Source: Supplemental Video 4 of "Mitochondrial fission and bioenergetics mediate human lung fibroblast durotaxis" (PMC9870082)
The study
The authors culture primary human lung fibroblasts on collagen I-coated polyacrylamide gels of uniform or graded stiffness, and test how mitochondria and energy metabolism relate to migration along a stiffness gradient (durotaxis).

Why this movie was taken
It belongs to a set (Videos 4-7) tracking single fibroblasts on stiffness-gradient gels with or without 2-deoxyglucose (2-DG, a glycolysis inhibitor) or oligomycin A (an ATP synthase inhibitor). The caption does not say which condition this file shows; from the order it may be an untreated or vehicle control or a 2-DG-treated cell, but this is unsure. Single panel, greyscale transmitted-light time-lapse, with no fluorescent marker. Frame interval and total time are not given for this file; the paper's first single-cell tracking on these gels ran for 24 hours. A white scale bar without a printed length is seen in the last frame. The direction of increasing stiffness is not marked.

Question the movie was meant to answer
How does a single lung fibroblast move and change shape on a stiffness gradient under this condition, and how far and in which direction does it go?

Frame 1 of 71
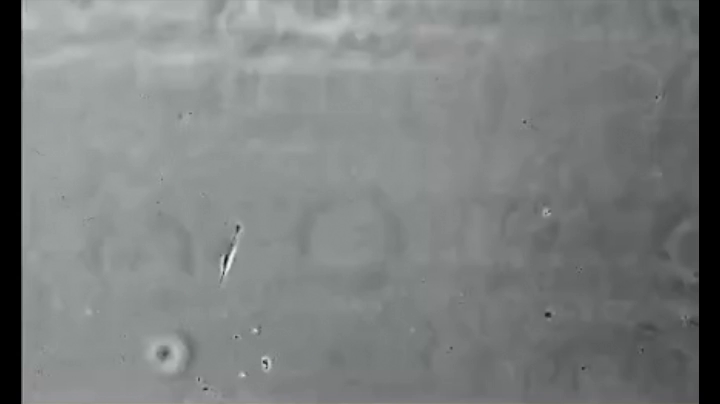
A single primary human lung fibroblast sits alone on a collagen I-coated polyacrylamide gel whose stiffness changes across its surface. Fibroblasts generally hold such a matrix through integrins, which couple collagen to actin-myosin bundles. The cell pushes out a front by actin polymerisation, pulls on its adhesions, and releases its rear. Stiffer gel resists the pull, so adhesions there tend to mature and bear more force, which can bias movement up the gradient (durotaxis). Actin turnover and myosin both consume ATP, from glycolysis or from mitochondria, and this video set tests that supply with 2-DG or oligomycin A. Which condition this cell is in is not stated.

At the start the fibroblast is attached and already elongated: it is a slim spindle with a thicker region, probably holding the nucleus, nearer the end that faces the round, haloed object. That end tapers to a point, while the longer, thinner process on the other side ends in a small knob. Its strong contrast, dark along one flank and bright along the other, suggests a fairly thick, narrow body rather than a thinly spread one. No broad fan-like lamellipodium is resolved at either tip, so the cell has an axis, and some asymmetry, but no clear front, and one frame cannot show whether it is moving. In primary lung fibroblasts on similar collagen-coated gels, cells do not elongate on 1 kPa and become spindle-shaped as stiffness rises (PMC5430127), so the gel under this cell is probably not at the softest end of that range. No other spread cell touches it, so contact with neighbours should not steer it at first. The stiffness direction is unmarked.

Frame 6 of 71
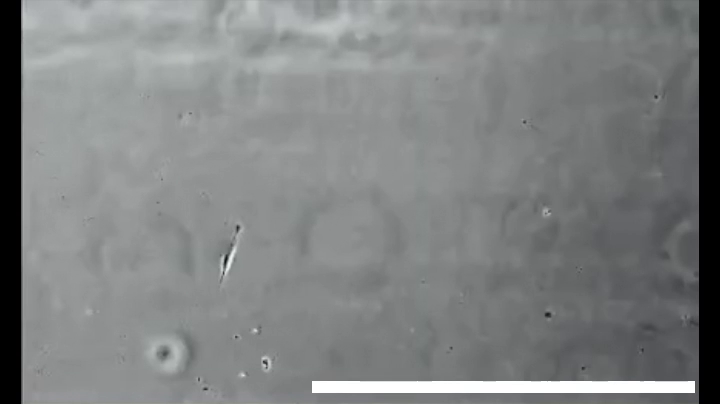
The fibroblast holds its place and its spindle shape over these frames. Both tapered tips stay at the same spots on the gel, and the thick middle does not shift between them, so there is no resolvable protrusion, rear release or transport of the cell body. A cell this elongated is probably held by adhesions near both ends, with actomyosin tension between them roughly balanced; net movement would need one end to advance or the other to let go. Neither adhesions nor force can be seen here.

This stillness does not yet point to an energy shortage or a weak response to stiffness. The frame interval is unknown, and if these frames span only minutes, a slow-moving fibroblast could look just as fixed, as could repeated video frames. The cell still has no identifiable front, so its direction remains open.

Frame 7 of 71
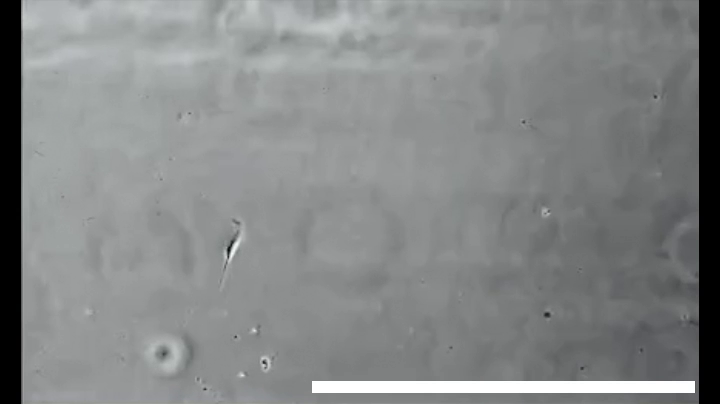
The fibroblast has begun to polarise. Its thick middle, probably carrying the nucleus, has moved by roughly a sixth of the cell length toward the end facing away from the nearby round, haloed object, while the opposite tip stays almost where it was. The process behind the body is now longer and thinner, like a tail still anchored to the collagen. The other tip has advanced slightly and changed from a small knob into a bent, broader ending, which may be a new actin-driven protrusion.

Specks on the gel barely shift, so this is cell movement, not stage drift. The probable mechanism is that actomyosin pulls the body toward fresh adhesions at the broadened end before the rear adhesions release. The cell therefore has a provisional front, though one step does not show durotaxis.

The abrupt change after several identical frames favours repeated video frames over a true pause, so the earlier stillness says little about the cell.

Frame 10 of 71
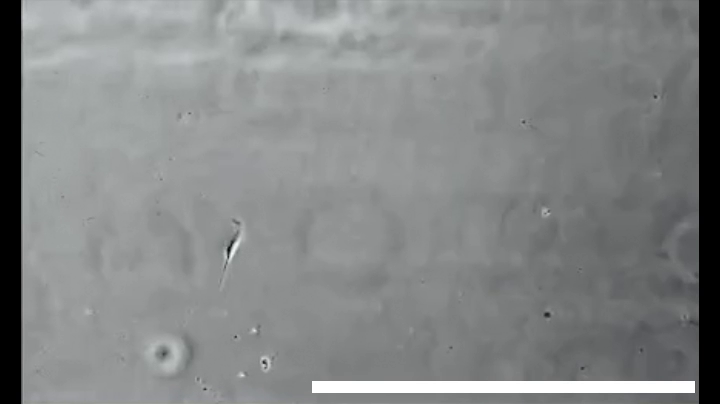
The fibroblast shows no further change here: the bent, broader leading tip, the body carried toward it and the thin rear tail all keep the form and place they had just taken up. It neither extends the new front nor releases the tail, so the polarised shape gives no evidence yet of sustained migration.

A cell held in this shape would probably be under tension between front adhesions and an anchored rear. However, even the fine outline of the tip, which normally fluctuates as actin assembles and retracts, looks the same throughout. That fits the earlier suspicion that each recorded time point is shown over several video frames, so this stillness should not be read as a stalled cell or as a sign of 2-DG or oligomycin acting. The useful comparison will be the next abrupt step, which should show whether the provisional front persists.

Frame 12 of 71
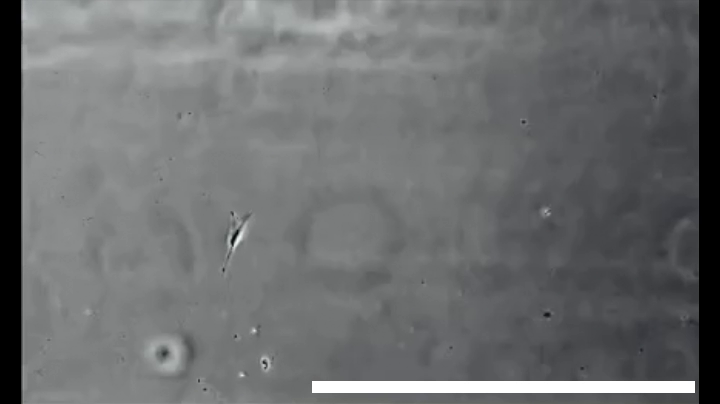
The fibroblast has now completed a migration step: its rear has let go and its body has moved forward again, still away from the round, haloed object. The tail tip, which stayed put through the previous step, has drawn up toward the body and ends in a small dark knob. The thick middle has advanced along the same axis, while specks on the gel hardly shift. Myosin contraction probably pulled the tail in once its adhesions weakened.

The front has also changed, from one bent tip into two diverging prongs with the cell spread between them. Two actin-driven protrusions have probably gained adhesions and now pull at an angle to each other; in other fibroblasts, such forks often resolve when one branch wins, turning the cell.

The provisional front has therefore persisted, and the cell can both protrude and retract. With the gradient unmarked, this shows directed movement so far, but not durotaxis.

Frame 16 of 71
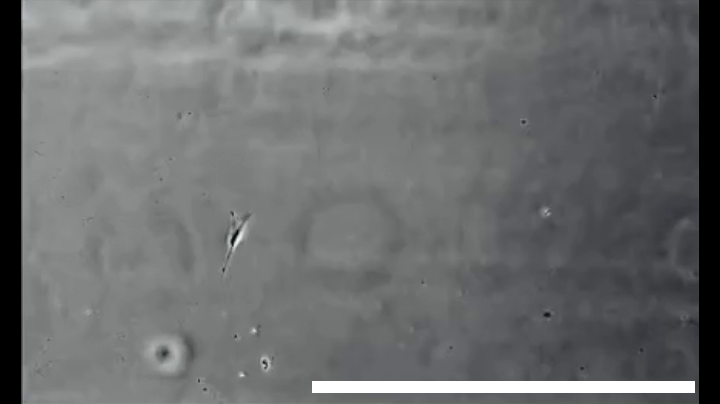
The fibroblast shows no resolvable change: the two front prongs, the body and the knobbed tail tip all keep their form and place, so the competition between prongs is neither resolved nor advanced. Real lamellipodia normally extend and retract within minutes, and not even the prong tips fluctuate, so this is probably the same recorded time point shown again rather than a pause.

The cell's jumps have come roughly five video frames apart, which suggests that the whole movie holds only about fourteen or fifteen recorded moments. If it spans anything like the 24 hours used elsewhere in the study, each jump would hide an hour or more of protrusion, adhesion turnover and contraction. The tail release and the fork may therefore be the net result of several smaller cycles, not the single migration step described earlier. Which prong wins, and whether the heading holds, can be judged only at the next jump.

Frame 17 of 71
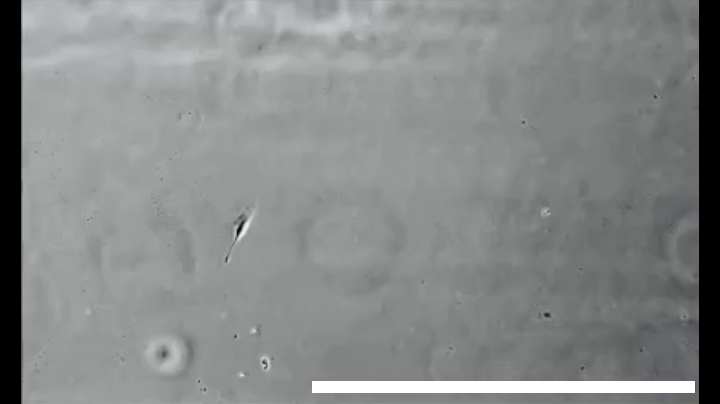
The fibroblast has resolved its forked front and moved on along one branch. The prong nearer the cell's original line of travel persists and has extended, while the other has withdrawn or merged into a narrow, faintly textured front. Its adhesions probably failed or never matured, so actomyosin tension now runs along a single axis, as the earlier note on forks suggested it might.

The front tip, thick body and tail tip have all advanced by similar small distances while specks on the gel stay put, so the whole cell has translocated rather than just stretched. The tail remains thin and trailing, which fits rear adhesions detaching at about the pace the front gains new ones.

The heading, away from the round, haloed object, has now held over three successive jumps. That shows persistent polarity and enough energy for protrusion and contraction, but it cannot identify the drug condition or separate durotaxis from ordinary directional persistence.

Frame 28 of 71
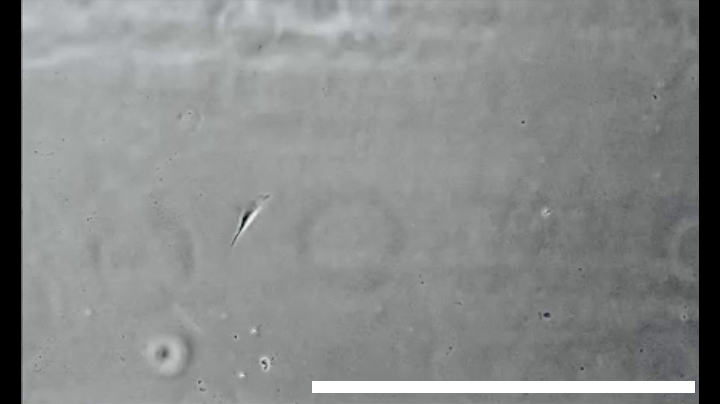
The fibroblast has completed two more crawling steps and is turning slightly as it goes. In the first, a thin, faint front reaches out ahead to one side of the old axis while the tail draws in. In the second, that front becomes a narrow, bent tip, and the bulky body slims into a spindle and follows it. Actin probably extended the thin front, and new adhesions there let myosin pull body and rear into line.

The tail is shorter and has lost its knob, so rear release is keeping up with the advance. Overall length hardly changes, which means the cell is translocating rather than stretching.

It still moves away from the haloed object, but its front now leads at an angle to its earlier path. This could be steering by stiffness or a random turn, and the unmarked gradient cannot separate them. Whatever the drug condition, the cell still powers repeated protrusion and retraction. The jumps still come about five frames apart, supporting repeated video frames.

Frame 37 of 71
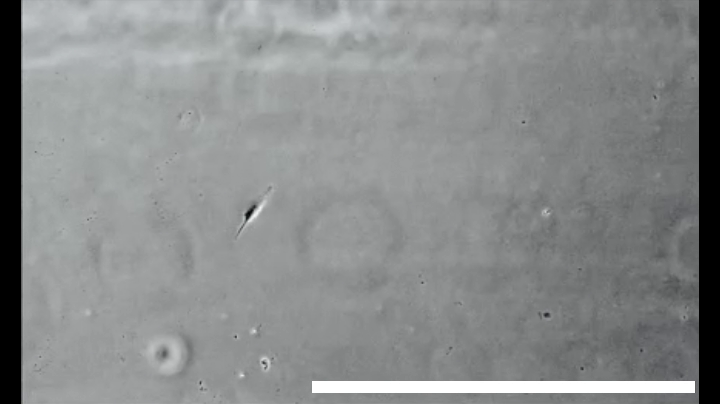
The fibroblast completes one more crawling step, and its front, body and tail all advance by a similar distance, roughly a seventh of a cell length, while the gel specks stay put. Cell length hardly changes, so rear release is still matched to front advance. After that step nothing resolvable changes, which fits a repeated time point better than a pause.

The bent front tip has straightened into a thin process in line with the body, so that bend has not developed into a sharper turn. The new front adhesions probably now bear tension along the cell's long axis. The middle has become more compact and bulging, with narrow processes on either side. This is probably the nucleus and surrounding cytoplasm being drawn forward by actomyosin, though a thicker region would also give stronger contrast.

Travel away from the haloed object continues, showing persistent polarity without a broad lamellipodium. It still cannot reveal the drug condition or separate durotaxis from ordinary persistence.

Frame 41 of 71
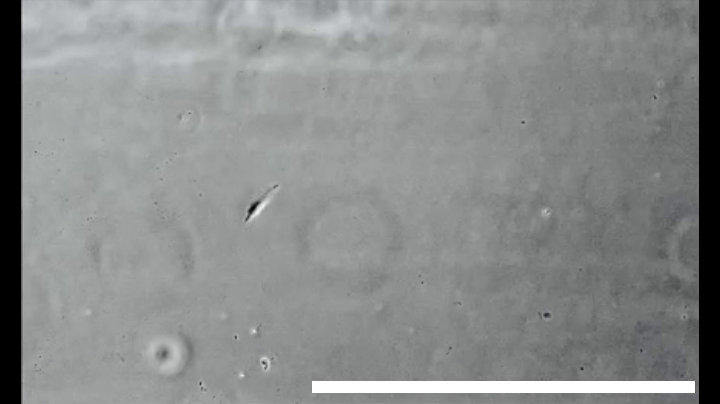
The fibroblast now pulls in its rear faster than it extends its front. In one jump, the long thin tail withdraws almost to the body, moving about three times as far as the body or leading tip, so the cell shortens by roughly a fifth. The last rear adhesions probably gave way under actomyosin tension and the stretched tail recoiled and contracted, but the jump is too coarse to show how fast. Unlike the previous step, rear release therefore exceeds front advance, and most of this change is shortening rather than travel.

The front still gains a little ground and ends in a small, slightly bent tip, while the cell's axis swings a few degrees. Losing the rear anchor may have let the body realign with its front adhesions, so the turn need not mean steering by stiffness. In other fibroblasts, tail release often precedes renewed protrusion; none is resolved here, and after the jump the cell stays unchanged, consistent with a repeated time point.

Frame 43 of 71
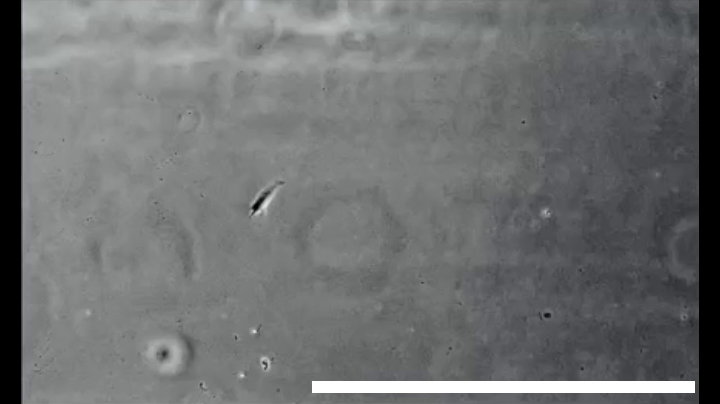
The fibroblast returns to coordinated crawling after its tail collapse. The rear, body and leading tip each advance by roughly a tenth of a cell length while the gel specks stay put. Because the cell neither lengthens nor recoils further, new front adhesions are probably forming about as fast as rear ones release. The earlier tail withdrawal therefore did not stall migration or reverse polarity.

The process ahead of the thick body is now broader, with its tip bent slightly to one side, and a short spur projects from the flank near the rear. Cytoplasm has probably flowed or been drawn into the front, and the spur may be a small side protrusion or a leftover attachment; changed illumination could exaggerate the widening. This is at most weak support for renewed protrusion after tail release, since the front gains no more ground than the rear.

The heading away from the haloed object persists, but without a marked gradient this still does not show durotaxis.

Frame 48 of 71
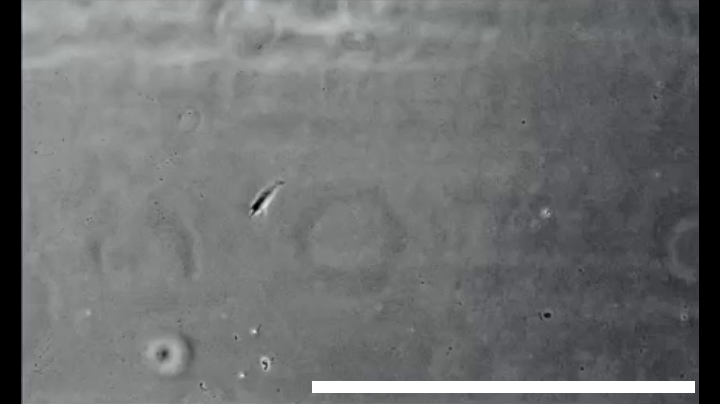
The fibroblast shows no resolvable change over this interval. Its thick body, slightly bent leading tip and the short spur near its rear all keep the same form and place, so it neither extends its front nor releases more of its rear. Even the fine outline of the tip, where actin turnover would normally cause small fluctuations, looks identical throughout. With earlier jumps about five frames apart, this most likely shows one recorded time point again, although a brief true pause cannot be excluded.

The spur therefore remains unexplained: its unchanged look is not evidence that it is a stable adhesion, since little or no real time may have passed. Nor does the stillness suggest that energy supply or contractility has failed. The next jump should show whether the spur is pulled in as the rear advances, and whether the cell keeps its heading after losing its long tail.

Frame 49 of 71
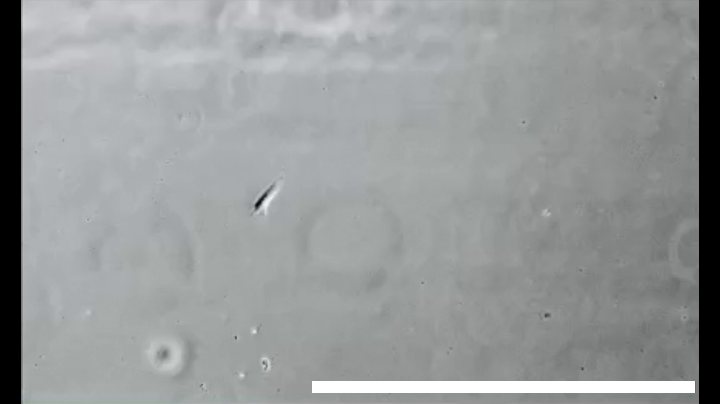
The fibroblast takes only a small step now. Its bent leading tip has given way to a thin, faint, straighter process, the thick body creeps forward by a few percent of the cell length, and the rear tip barely shifts. The front seems to reach farther ahead than it does, because a small speck that already lay on the gel beyond the tip now lines up with the faint process; the process itself gains little more than the body. Actin assembly has probably reshaped the front rather than driven a long extension, with the rear still held by adhesions. This is weak support for renewed protrusion after tail release, and the field also brightened, so the faint tip's exact end is uncertain.

The spur near the rear is still present after what looks like a real time step, and has hardly moved. That fits a remaining attachment somewhat better than a transient side protrusion, but adhesions are not visible.

The cell keeps its general heading away from the haloed object. The small change in tip direction could be ordinary exploration as easily as a response to stiffness.

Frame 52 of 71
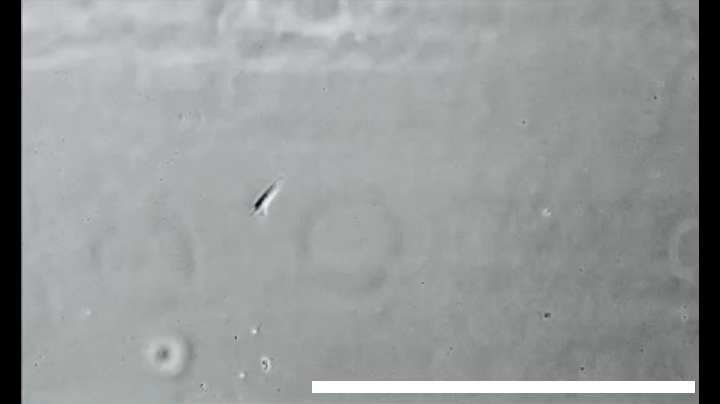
The fibroblast shows no resolvable change over these frames. Its thin leading process, thick body, rear tip and the spur near the rear all keep the same form and place, so the newly extended front has neither been pulled back nor been followed by the body. The only differences are faint background variations in empty gel, which say nothing about the cell.

As in earlier still stretches, this is most likely the same recorded time point shown again. The persistence of the thin process therefore does not show that it has formed lasting adhesions, and the fixed spur adds nothing to the case for a rear attachment. Nor does it suggest that ATP supply or contractility is failing. The next real time step should show whether myosin draws the body and rear up behind this extension, or whether the front retracts and the cell stays put.

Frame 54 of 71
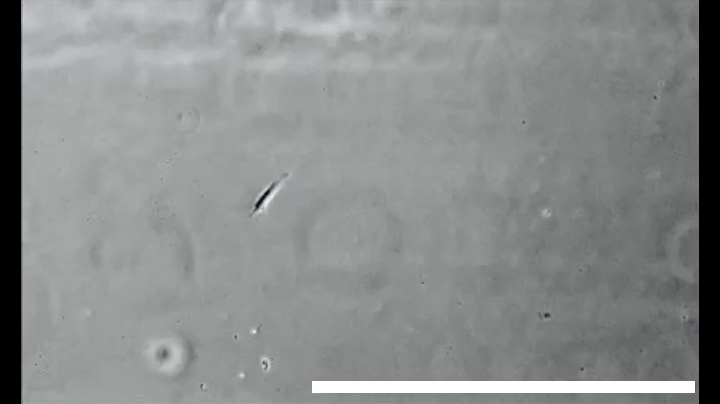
The fibroblast stretches: its leading process extends and becomes more distinct, ending in a dark tip, while the rear tip stays put, lengthening the cell by roughly a sixth. The thick body shifts only slightly and lengthens toward the front without a clear change in width, so this is mostly elongation rather than travel. Actin assembly is probably driving the front outward, with new adhesions holding it while older ones keep the rear in place. This is the first clear gain at the front since the tail collapse that is not matched by the rear, although a brightness change makes the exact end of the faint tip uncertain.

The spur near the rear has largely withdrawn into the flank, although the rear tip has not advanced. That weakens the earlier idea that it was a lasting attachment; it was more likely a side protrusion, or a weak adhesion that let go. Losing it leaves a single axis, probably with tension running from front to rear. The heading persists, but durotaxis remains undetermined.

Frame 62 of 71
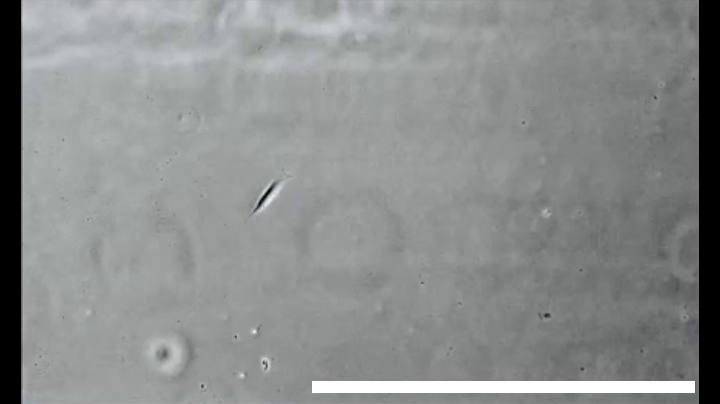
The fibroblast stops gaining ground at its front and instead draws its body slightly forward between two ends that stay nearly in place. In one jump, the dark-tipped process of the previous step gives way to a blunter front with only a faint, short extension bent to one side. The thick middle keeps its length and width and shifts a little toward it, while the rear keeps its place and thins to a fine thread that trails back over gel the cell had already crossed. Myosin is probably pulling nucleus and cytoplasm off the rear, and the thread may be a retraction fibre, the thin tether that migrating cells commonly leave attached behind them (PMC9786993). Part of the front has probably retracted or thinned because its newest adhesions did not hold.

The previous extension was therefore at least partly short-lived. The last trace of the spur has smoothed into the flank, again fitting a transient side protrusion. Polarity persists, but net travel in this step is small. A single weak step is not evidence of 2-DG or oligomycin action, and durotaxis stays undetermined.

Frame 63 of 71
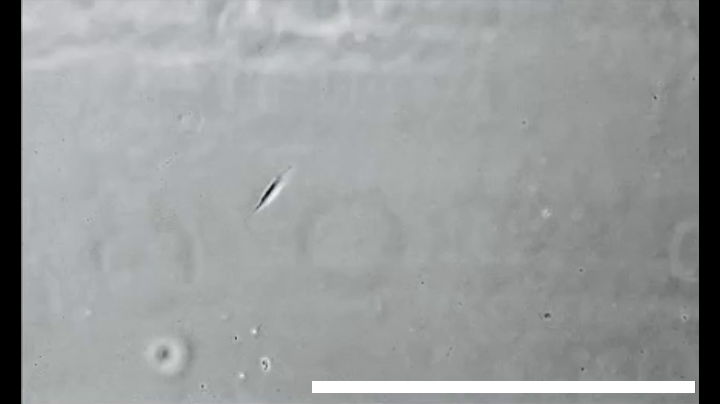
The fibroblast pushes its front out again while its body moves up behind it. In this step, the faint extension bent to one side is replaced by a distinct, straight, tapered process in line with the body, reaching about a tenth of a cell length farther. The thick body moves a little over half as far the same way, and its dense rear edge comes with it, leaving only a faint thread that ends about where it was, while gel specks stay put. Actin has probably rebuilt the protrusion along the main axis, with myosin drawing body and rear cytoplasm forward; the thread is probably a retraction fibre still stuck to the collagen rather than the loaded rear of the cell. The field also brightened, so both faint ends are uncertain.

The previous front loss was therefore temporary: the cell seems to probe, partly retract and probe again, with its body advancing in small increments. The side-bent tip did not become a turn. The heading away from the haloed object persists, showing retained polarity but not durotaxis or drug condition.

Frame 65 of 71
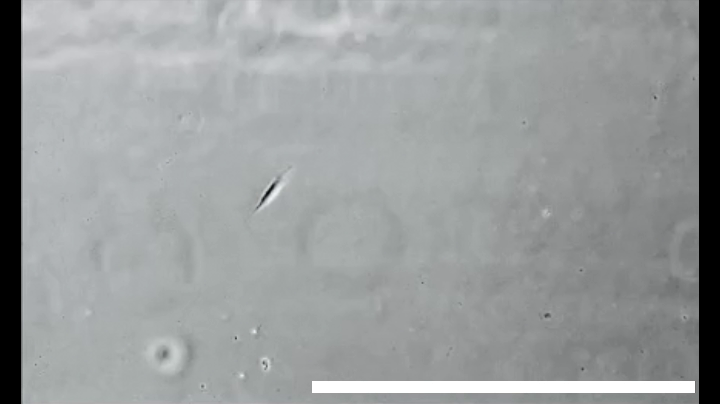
The fibroblast shows no resolvable change over these frames. Its rebuilt straight front process, thick body and faintly tapering rear all keep the same form and place, so the front has neither been pulled back nor been followed by the body.

Because the jumps have come about five frames apart and the last one has only just happened, this is most likely the same recorded time point shown again. The process therefore cannot yet be called stably adhered: the previous extension also looked distinct before it was partly lost at the next step. Nor does the stillness suggest failing ATP supply or contractility. The next real step should show whether this front holds long enough for myosin to draw the body up and free the rear, or whether the cell again probes and retracts.

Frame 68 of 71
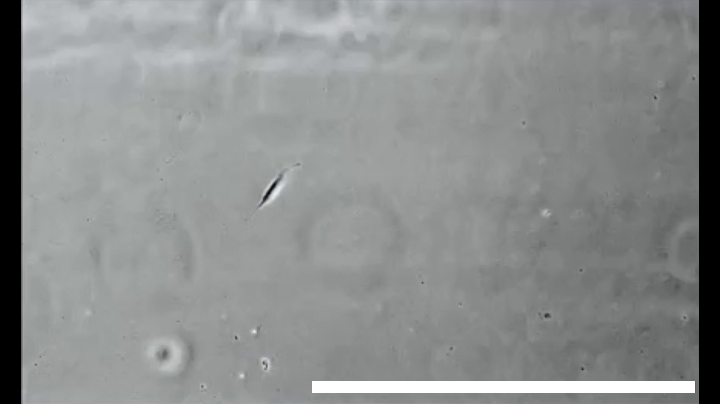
The fibroblast keeps its rebuilt front this time and extends it farther. In one jump, the leading process gains about a tenth of a cell length, and its end becomes a thin, dark-tipped extension bent to one side. The thick body moves about half as far the same way and its dense rear edge keeps pace, so the body itself travels without stretching. Behind it only a faint thread remains, ending about where it was; it is now longer, as expected of a retraction fibre drawn out between the moving body and an old attachment. Actin has probably added to a front whose adhesions held well enough for myosin to draw the body forward.

This favours the "hold and follow" outcome over another retraction, although the dimmer field may sharpen the tip and make its gain look larger. The bend may be the start of a turn or only sideways probing, since earlier bends straightened out. The heading away from the haloed object persists, still without distinguishing durotaxis from ordinary persistence.

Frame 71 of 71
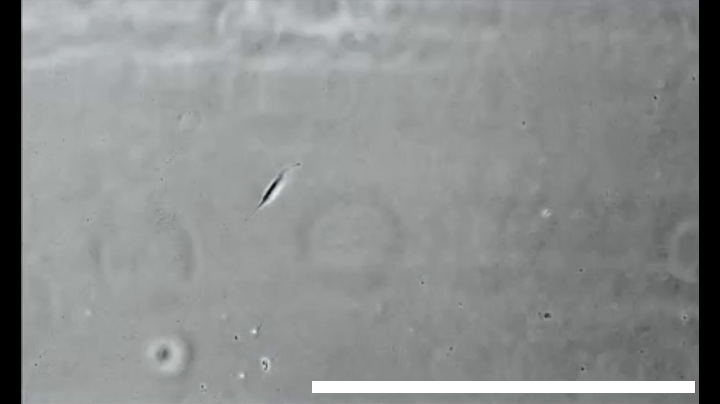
The fibroblast shows no resolvable change as the movie ends. Its bent leading tip, thick body and thread-like rear keep their form and place, so this is most likely the last time point shown again. Whether the bend would have become a turn, or the rear thread would have let go, stays unanswered.

Across the movie, the cell keeps one polarity and crawls away from the haloed object as a narrow spindle. Through the first half or so, its body gains on average about a tenth of the starting cell length or more per step, with front advance mostly paired with rear release. After the tail collapse and the one matched step that follows, each body step averages less than half of that, while the front is extended, partly lost and rebuilt. The body's thick rear first stays put and then follows in the last two steps, leaving a thin thread attached behind. Slower travel therefore cannot be put down to a held rear alone; a front that does not hold may matter as much.

The cell could still fuel protrusion and contraction, but without a comparison cell this does not reveal the drug condition. With no marked gradient or printed scale, neither durotaxis nor absolute distance can be judged.

